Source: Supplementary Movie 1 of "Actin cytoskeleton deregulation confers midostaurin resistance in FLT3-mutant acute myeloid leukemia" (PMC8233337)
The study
The authors compare human acute myeloid leukaemia cell lines sensitive to the FLT3 inhibitor midostaurin (MID-Sens, parental) with lines made resistant by rising doses (MID-Res). They study FLT3 and RAC1 signalling, the actin cytoskeleton, cell mechanics and attachment to bone marrow stromal cells.

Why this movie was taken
It shows one adhesion force measurement on the sensitive line. MV4-11 MID-Sens cells were co-cultured for 24 h in serum-free medium on a layer of HS-5 human mesenchymal stromal cells. The method is FluidFM, an atomic force microscope with a hollow micropipette cantilever (4 µm aperture) on an inverted microscope. The cantilever approaches a leukaemia cell at 5 µm/s, presses on it to 3 nN, applies 300 mbar underpressure and is retracted at 5 µm/s. Single-panel greyscale transmitted-light view, with no fluorescent marker. No drug is mentioned for this movie. No clock or scale bar is visible in the frames supplied; frame interval and playback speed are not stated.

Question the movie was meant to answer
How do the targeted leukaemia cell and the stromal layer respond when the cantilever contacts the cell, applies suction and is withdrawn?

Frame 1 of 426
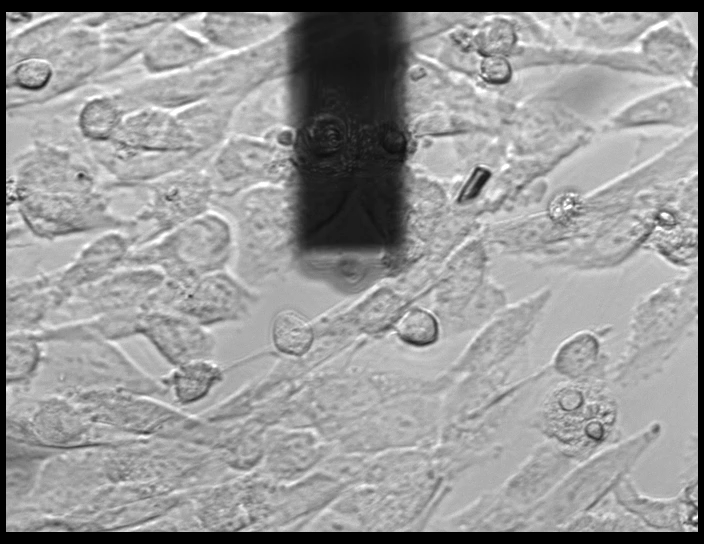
Two cell types share this co-culture, and the bond between them is about to be tested. The HS-5 stromal cells are the flat, elongated, granular cells, spread on the substrate in an incomplete layer with bare gaps. Such cells normally hold on through integrin-based focal adhesions and actin stress fibres. The small, rounded, refractile cells, several of them resting on stromal bodies or thin processes, are most likely MV4-11 leukaemia cells, though without a marker a rounded or dying stromal cell could look similar.

In marrow, leukaemic blasts hold onto stroma through receptors such as the integrin VLA-4 binding VCAM-1, with chemokine signals and RAC1-driven actin supporting the contact; this attachment can shelter them from drugs. None of these molecules is visible here. The hollow cantilever will grip one blast by suction and pull, so the force needed reports how strongly the whole contact holds, including how far cortex, membrane and stroma stretch before bonds fail.

For now the co-culture appears mechanically undisturbed: the rounded cells just beyond the tip keep smooth outlines, and the stromal processes beneath them look intact. The blurred tip probably still hovers above the layer, and which cell it will take is not yet clear.

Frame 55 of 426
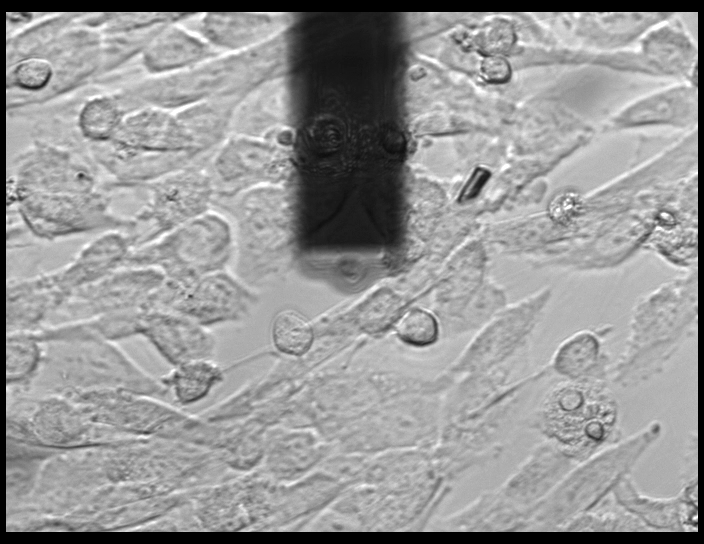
The co-culture stays at rest: no leukaemia cell or stromal cell visibly moves, deforms or detaches, and the cantilever tip keeps the same position and blur, so nothing suggests that it has yet loaded a cell.

This quiet stretch serves as a baseline. The rounded cells just beyond the tip keep their outlines and their places against the stromal processes, which fits cells that are attached, although settled cells in still medium could look the same; only the pull will separate these possibilities. The HS-5 edges and thin processes also hold their shape. Stromal cells and blasts usually remodel their actin over minutes, so this interval is probably too short to show crawling or spreading, but the frame interval is unknown. Any abrupt shift of a blast or a stromal process later can therefore be attributed more safely to the cantilever than to the cells' own motility.

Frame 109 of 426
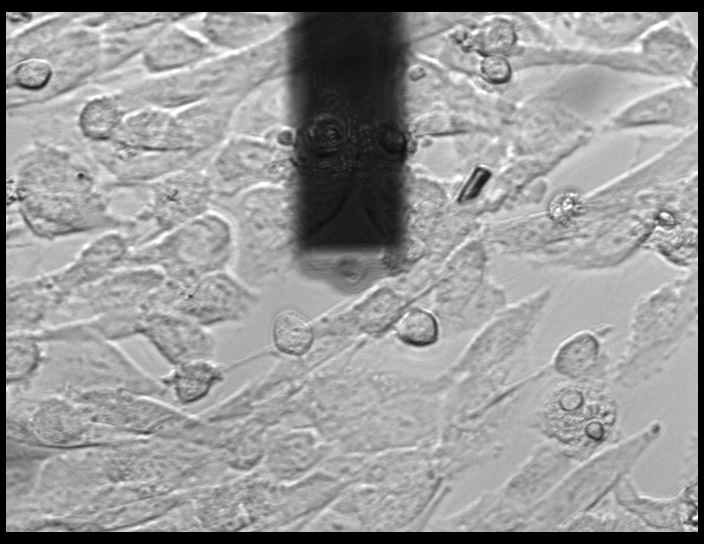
The co-culture is still at rest: no blast or stromal cell shifts, flattens or detaches. The two rounded cells nearest the tip keep their outlines and their places along the thin HS-5 processes, and the tip's blur is unchanged. At the stated approach speed of 5 µm/s, a cantilever would cross the height of a leukaemia cell in a few seconds, so an unchanged tip probably means that the approach has not begun, or that these frames span very little time.

The stromal cells near the cantilever also keep their edges, so there is no sign that it is dragging on the layer. Their shape is presumably held by a balance between actomyosin tension and adhesion to the substrate, although neither is visible here. The longer baseline strengthens the earlier reading that the cells' own motility is negligible on this timescale, but it still says nothing about how firmly any blast is bound.

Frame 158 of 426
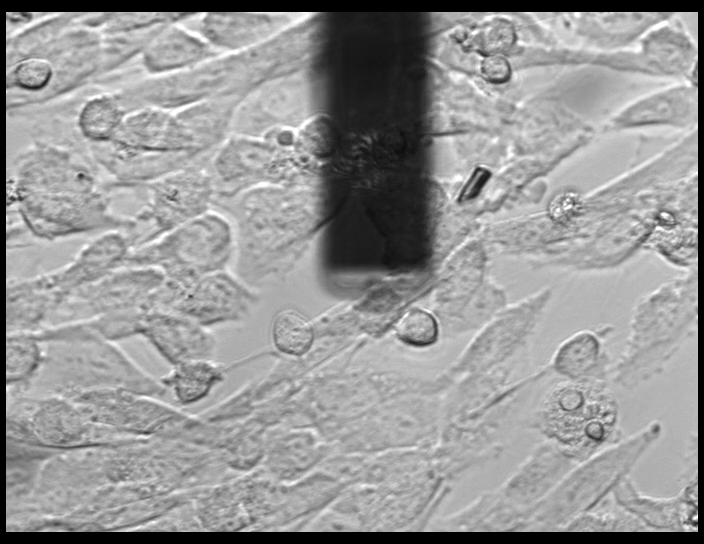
The co-culture still carries no visible load, but the cantilever is now being steered toward a target. After holding still for most of this interval, the tip shifts sideways and forward in the last few frames, while the blasts and stromal cells keep their places. It now lies over an HS-5 cell body, close to the rounded, refractile cell on that cell's margin. This cell is therefore the likelier target, though its neighbour on the thin process is not excluded.

The shift is also a small test of the layer. A rounded cell and stromal edges uncovered by the cantilever remain where they were, and no process is dragged along, so the tip was probably clear of the cells rather than stuck to them. Its edges are about as blurred as before while the cells stay in focus, so it appears to travel at the height at which it was already hovering. The darker patch on the stromal cell beneath the tip is probably overlap with the defocused tip, not compression. Bond strength remains untested.

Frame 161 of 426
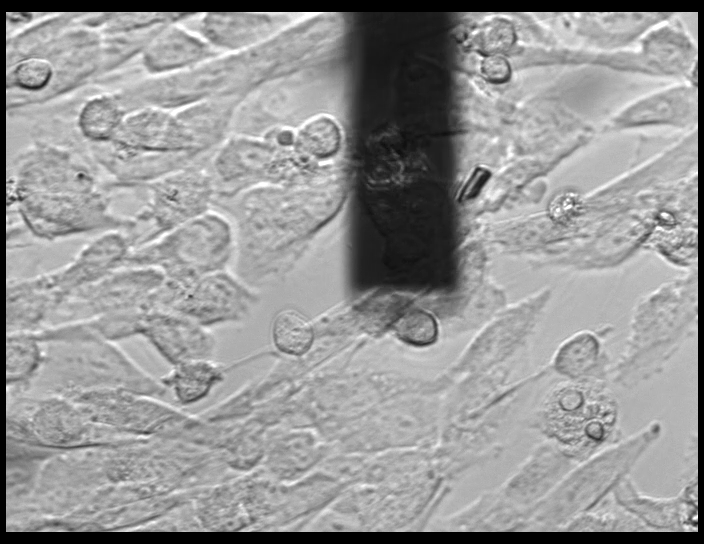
The likely target blast is now being lined up under the hollow tip, but its bond to the stroma is still unloaded. Over these few frames the cantilever moves steadily sideways and forward until its defocused end shades the near edge of the rounded cell on the HS-5 margin. That cell keeps its place and round outline, so its dimmer near edge is probably the tip's shadow rather than cortex flattening under the 3 nN press. This strengthens the earlier choice of target over the neighbour on the thin process.

Another rounded cell, partly covered before, emerges beside the shaft still round and in the same place against its stromal neighbour. The stromal processes do not bend or trail after the tip either, so the cantilever is probably travelling above the layer without catching membrane. Neither suction nor adhesion strength can be read yet.

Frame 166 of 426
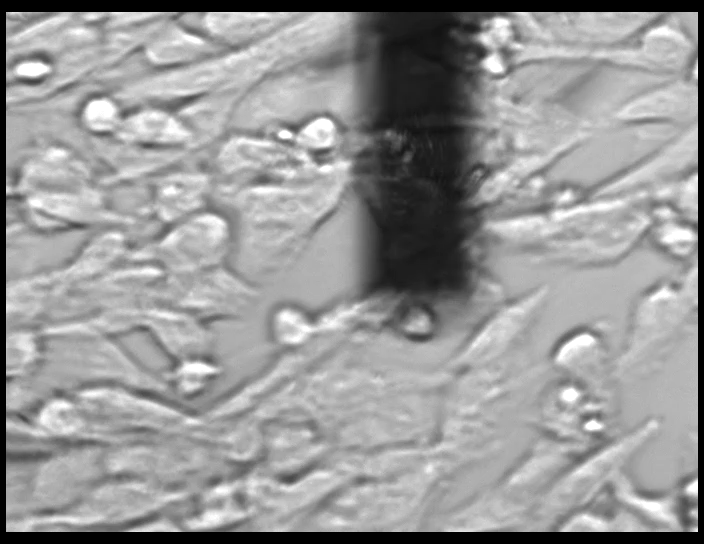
The target blast is now lined up with the tip but still shows no sign of being pressed or pulled. The cantilever makes one last small shift that brings its transparent end over the whole cell, roughly centred on it, and then stops. The blast stays on the HS-5 margin with its outline unchanged through the overlying tip, and the stromal processes nearby neither bend nor trail.

In the last frames, cells across the whole field change appearance at once, including cells far from the tip. That points to a change of focus and not to swelling, rounding or a response to load. The cantilever's edges blur at the same moment, so the focal plane has probably moved away from the hovering tip, to below the layer.

The new focal plane does carry some information about the cells: most rounded cells now act as small lenses and brighten, as expected of tall, nearly spherical bodies on a flatter stromal layer, which fits blasts but would also fit rounded stromal cells. The target brightens less, most likely because the cantilever blocks its light. Its smaller, darker outline therefore cannot be taken as compression, and its adhesion remains untested.

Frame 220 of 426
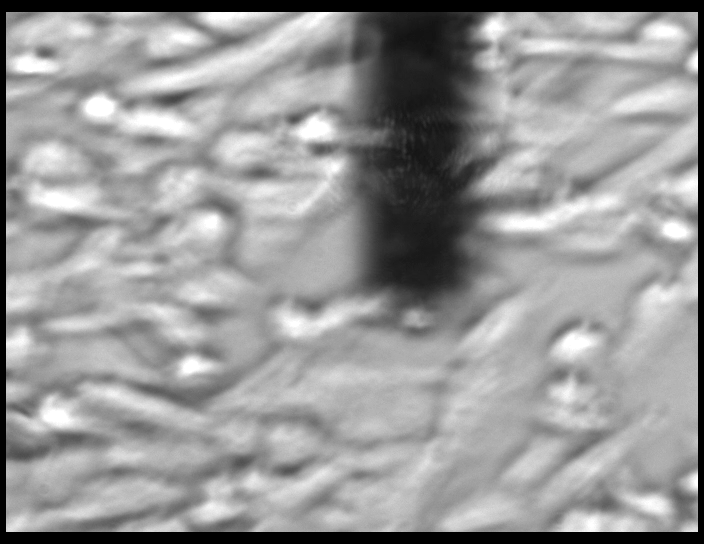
The target blast and the stromal layer still show no response that can be assigned to the cantilever. The blast shrinks to a small bright spot and loses its dark rim, but untouched cells across the field blur gradually over the same interval. This fits a continuing change of focus rather than pressing or suction. The cantilever's edges soften a little as well instead of sharpening, so the focal plane is probably sinking further below the layer, away from the hovering tip. The slight common drift of cell images is also probably optical, not traction on the layer.

The rounded cells still concentrate light into compact spots while the stromal granules and thin edges fade, as expected if tall, near-spherical cells sit on thinly spread HS-5 cells. The target remains beside the same stromal margin, and its neighbour stays on its process, so neither has visibly detached. With the cell outlines this blurred, however, a gentle 3 nN indentation could go unseen: contact cannot be excluded, and adhesion is still unmeasured.

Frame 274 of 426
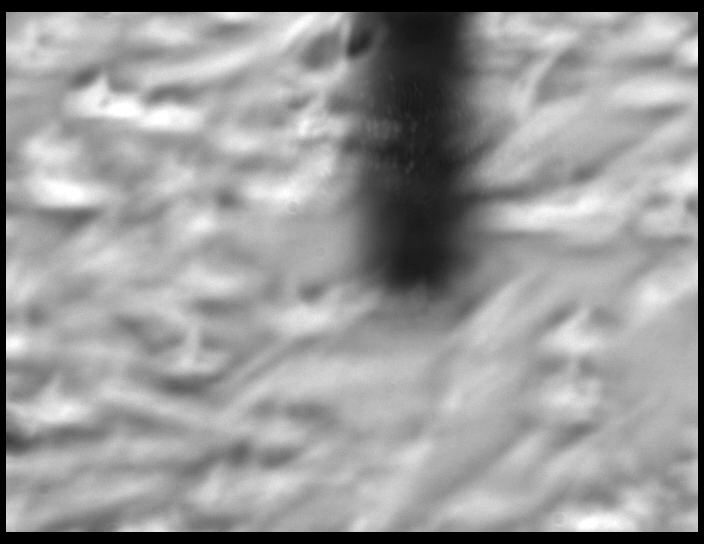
The target blast and HS-5 layer still give no readable mechanical response. The blast's small bright spot fades, returns at the same place on the stromal margin, then becomes indistinguishable, while untouched cells far from the cantilever blur, partly recover and blur more strongly in step. Its brief return argues that the first fading was optical and that the blast was still in place then; its final disappearance is not evidence of suction or detachment.

Broad HS-5 bodies keep their overall layout, with no local stretching or trailing process pointing toward the tip. The spiky shapes that replace the compact spots of rounded cells appear in many places at once, so they are defocused images, not protrusions or blebs.

The cantilever blurs, partly recovers and blurs again together with the cells, which fits a focal plane lying well below both. Whether the tip has meanwhile been lowered onto the blast cannot be told: contact could be hidden in this blur, and bond strength remains unmeasured.

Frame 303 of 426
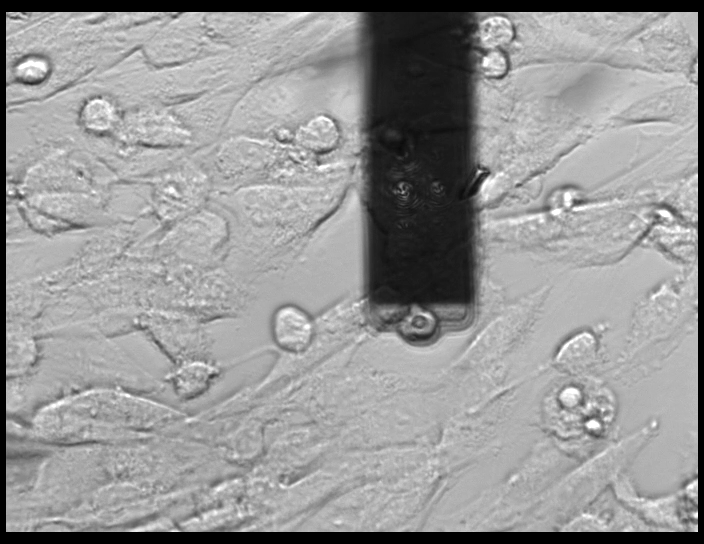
The target blast now sits directly beneath the hollow tip and is probably in contact with it, or nearly so, while still bound to the stroma. When the cells come back into focus, the cantilever end sharpens with them, whereas before it was blurred when they were sharp, so the tip has come down to roughly cell height. A small ring centred on the blast, about a third of its width, is most likely the 4 µm aperture, positioned where suction could seal it against the membrane.

The blast keeps a round outline at the stromal margin, which confirms that its earlier disappearance was optical. A 3 nN press would be resisted by cortical actin and flatten the cell mainly along the viewing axis, so indentation could go unseen, and suction cannot be read either.

The neighbouring blast remains on its thin process, and the HS-5 edges neither buckle nor stretch, so any load is local and nothing has yet visibly detached.

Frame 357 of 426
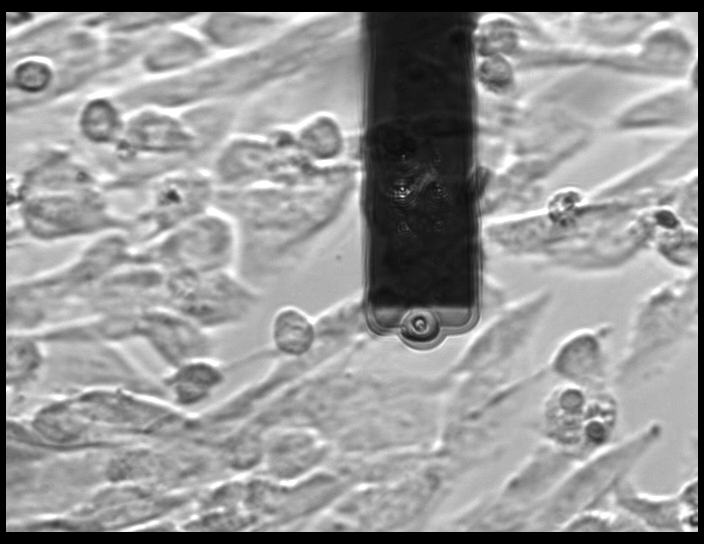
The leukaemia cell and its stromal support show no deformation I can assign to force, and capture of the blast is still unproven. As the focal plane leaves the layer, HS-5 edges gain broad halos and rounded cells everywhere turn from bright to dark, smoothly and together, so this is optical rather than swelling or dying. The hollow tip meanwhile stays sharp or sharpens, so it now lies at a different height from most of the layer, probably above it. A blast being lifted while focus follows it would look like this, but so would refocusing on a stationary tip.

Sharper now, the round contour continues into the cantilever's end, so my earlier reading of it as the blast's outline is doubtful: much of it may be the hollow tip itself.

The neighbouring blast keeps its place on its process, and no stromal strand visibly stretches toward the tip. If pulling has begun, any sideways strain in the layer is too small to see; bond rupture is not visible.

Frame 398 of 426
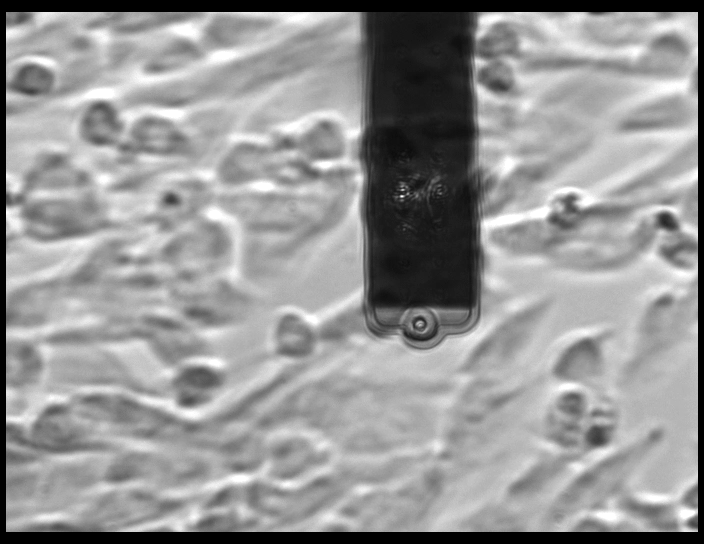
Whether the target blast has yet left the stroma cannot be decided from this view. HS-5 edges and untouched rounded cells continue to blur together and then, in the last part of the interval, stop changing. The edges of the tip sharpen over the same period and level off at the same time. That is what refocusing upward onto a stationary tip would give; retraction with the focus kept on the rising tip would look much the same, so the height of the tip above the layer is not measured here.

The round contour at the tip stays crisp while the neighbouring blast blurs, which would fit a cell held by suction at the height of the tip. It is about cell-sized, but it is also concentric with the hollow tip and may be partly the tip's own outline, and the cantilever hides the contact site.

In FluidFM pulls on HeLa cells, detachment ran through several unbinding events over roughly 24 µm (PMC3527581), as cortex and membrane stretched and bonds failed in turn. Here no tether or displaced HS-5 process is visible, and the neighbouring blast keeps its place, so any strain was local, mainly vertical, or already relaxed. Neither rupture nor bond strength can be read from this view.

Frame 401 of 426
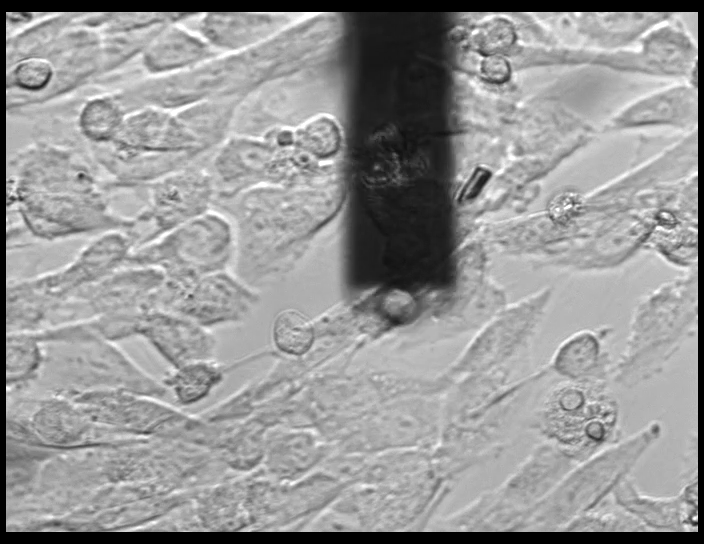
The target blast has most likely left the stroma and is travelling with the cantilever. As HS-5 cells across the field come back into sharp focus, the cantilever blurs, which confirms that it now sits well above the layer. It then drifts sideways and backward, and the round body at its end moves with it while every other cell keeps its place. The site just uncovered at the stromal margin shows no rounded cell left behind, the best evidence so far for detachment; the bright round body itself could still be partly the hollow tip.

The HS-5 margin near that site shows no obvious tear, hole or retracting edge, and the neighbouring blast remains round on its thin process. The bond between blast and stroma therefore probably failed before the stromal cells' hold on their substrate, though small membrane remnants would go unseen. No tether is distinguishable, and the rupture itself remains hidden.

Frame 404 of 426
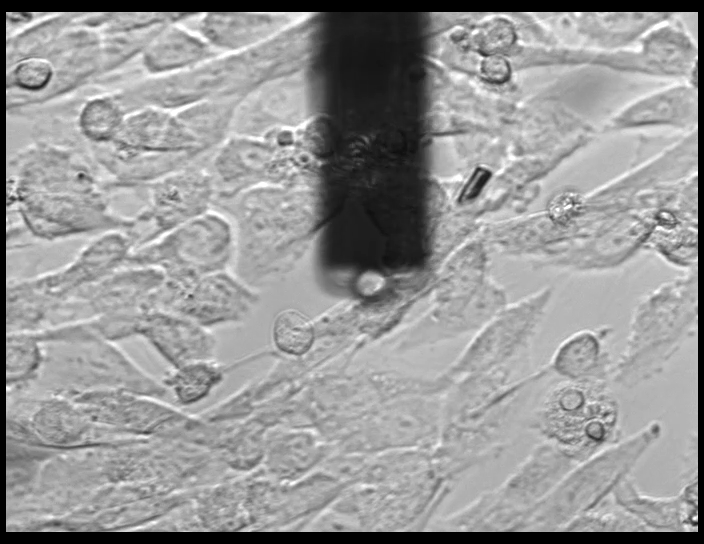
The captured blast, if the bright round body is indeed that cell, now travels freely with the cantilever and shows no sign of remaining hold on the stroma. The body keeps its place at the hollow end as the tip slides steadily sideways and backward, consistent with suction still sealing the membrane against the aperture. It looks brighter and more compact, but a rounded cell lifted out of focus acts as a lens, so this is no evidence of shrinkage or damage; part of it may still be the hollow tip.

The stretch of HS-5 cell left behind is now more openly visible: its granular body and margin continue unbroken, with no rounded cell left on it and no strand drawn after the tip. This strengthens the reading that the blast–stroma contact failed while the stromal cell kept its grip on the substrate. Thin membrane tethers or torn-off receptor patches would be invisible here. The neighbouring blast stays round on its process, so the detachment was confined to one cell.

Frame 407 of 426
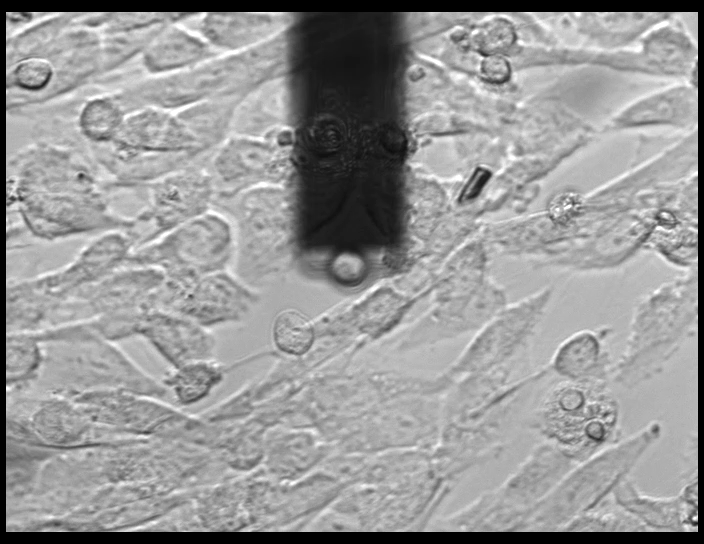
The captured blast has now been carried off the HS-5 margin and mostly over bare substrate, a little over two cell diameters from its old site, still held at the hollow tip. The tip has come back to the place and blur at which it hovered empty at the start; there its end showed only a faint dark spot, and now it carries a bright, cell-sized round body. That is the clearest sign that the body is the cell and not only the tip's own outline. The body follows each sideways and backward step until the tip stops, while the stromal cells stay still, so the suction seal has outlasted the bond to the stroma.

The body shows a clearer dark rim and uneven interior, while the layer stays in focus. Its compactness in my last note was therefore probably optical, and this change need not be swelling; the tip may have changed height slightly.

More of the HS-5 strip beneath the former contact is exposed, with a continuous margin, granular cytoplasm and an oval region that is probably its nucleus. It neither recoils nor trails toward the blast, and the neighbouring blast remains attached, further supporting local failure between blast and stroma. Remaining membrane fragments cannot be excluded.

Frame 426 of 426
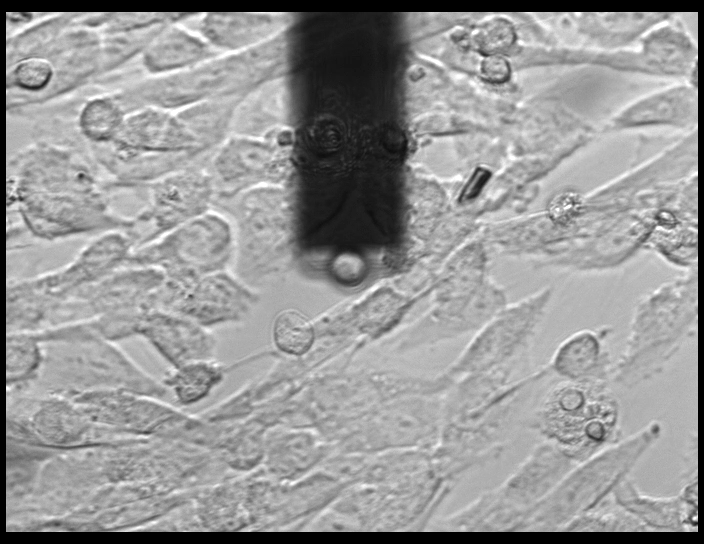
The system has come to rest, with no visible change: the captured blast stays at the hollow tip, and no stromal cell or neighbouring blast moves. The body neither slips off nor visibly collapses, which fits a stable suction seal and a cortex and membrane that withstand the underpressure, although it is out of focus, so small blebs or membrane drawn into the 4 µm aperture would go unseen.

The HS-5 strip beneath the former contact shows no delayed retraction, rounding or gap, and its margin lies where it lay before the pull. Had its own anchorage been torn, actomyosin tension would probably have pulled the margin back, so the stillness supports failure at the blast–stroma contact, within the limits of an unknown time span. Faint lines and a small speck at the former site were hidden by the blast before, so they may be thin stromal edges that were always there or fragments left behind. The neighbouring blast also remains on its process. The movie therefore supports local removal of one cell from a largely intact layer, but which bonds broke, and at what force, only the cantilever's deflection record and molecular tests could show.

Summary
Leukaemia blasts attach to flat HS-5 stromal cells. The hollow cantilever grips one blast by suction and pulls, loading the blast–stroma contact, its cortex and the stromal cell in series. Times are frame numbers, because no clock is visible. Until about frame 155 the co-culture and cantilever were at rest. By 163 the hovering tip was centred over a rounded cell, probably a blast, on an HS-5 margin. From about 165 to 290 cells and tip were out of focus together, which hid any response. From about 294 to 320 the tip was sharp along with the cells, much sharper than when it had hovered, so it had come down and contact was probable. From then to about 385 the layer blurred while the tip sharpened, which refocusing onto the tip or retraction could give. By 400 the layer was back in focus and the tip blurred again, so it had been raised; by 401 it carried a round body and the target's site was emptying. By 407 it was back at its starting position, with a bright, lens-like body where the empty tip had shown only a faint spot. The stromal cells and neighbouring blast stayed in place.

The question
The movie answers this partly. The outcome is clear: the targeted cell, present at its stromal margin in frames 1 and 161, has gone from there by 426 and is held at the tip (401–426). The stromal strip beneath shows no tear, retraction or dragged process, its margin lies where it lay before, and the neighbouring cells remain, so the blast–stroma contact probably failed before the stromal cell's own anchorage. The response to contact, suction and initial pull is not resolved: indentation, membrane aspiration, tethers and rupture were hidden by the cantilever, the viewing axis and defocus (for example 274), and the frame of detachment cannot be named. Force, bond molecules and any effect of resistance cannot be judged.

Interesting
First, a large, granular, rounded cell contains smooth, round bodies throughout. They could be vacuoles in a stressed or dying cell, or smaller cells engulfed by or resting on it. As the focus passes through the layer, they turn from bright to dark in the same order as the neighbouring blast (303 to 341), so they probably refract more strongly than their surroundings; a watery vacuole should do the reverse. Dense bodies, such as small or dying cells or lipid droplets, now seem likelier, though I am not certain. Labelling each cell type, with a death dye, a lipid dye and confocal sections, would tell.

Second, several rounded cells sit on or at the end of thin processes rather than broad bodies. These could be stromal retraction fibres or contacts drawn out by the blasts, and might yield more under pulling. Their position is clear, their meaning speculative. Membrane labels and pulls compared by attachment site would test this.

Third, rounded cells differ: most are smooth, one is crumpled and spiky, and the target had a pointed side facing the stroma in frame 1. This could reflect polarity, adhesion strength or viability; confidence is low. Live actin and viability imaging before each pull, matched to its force curve, could separate these.

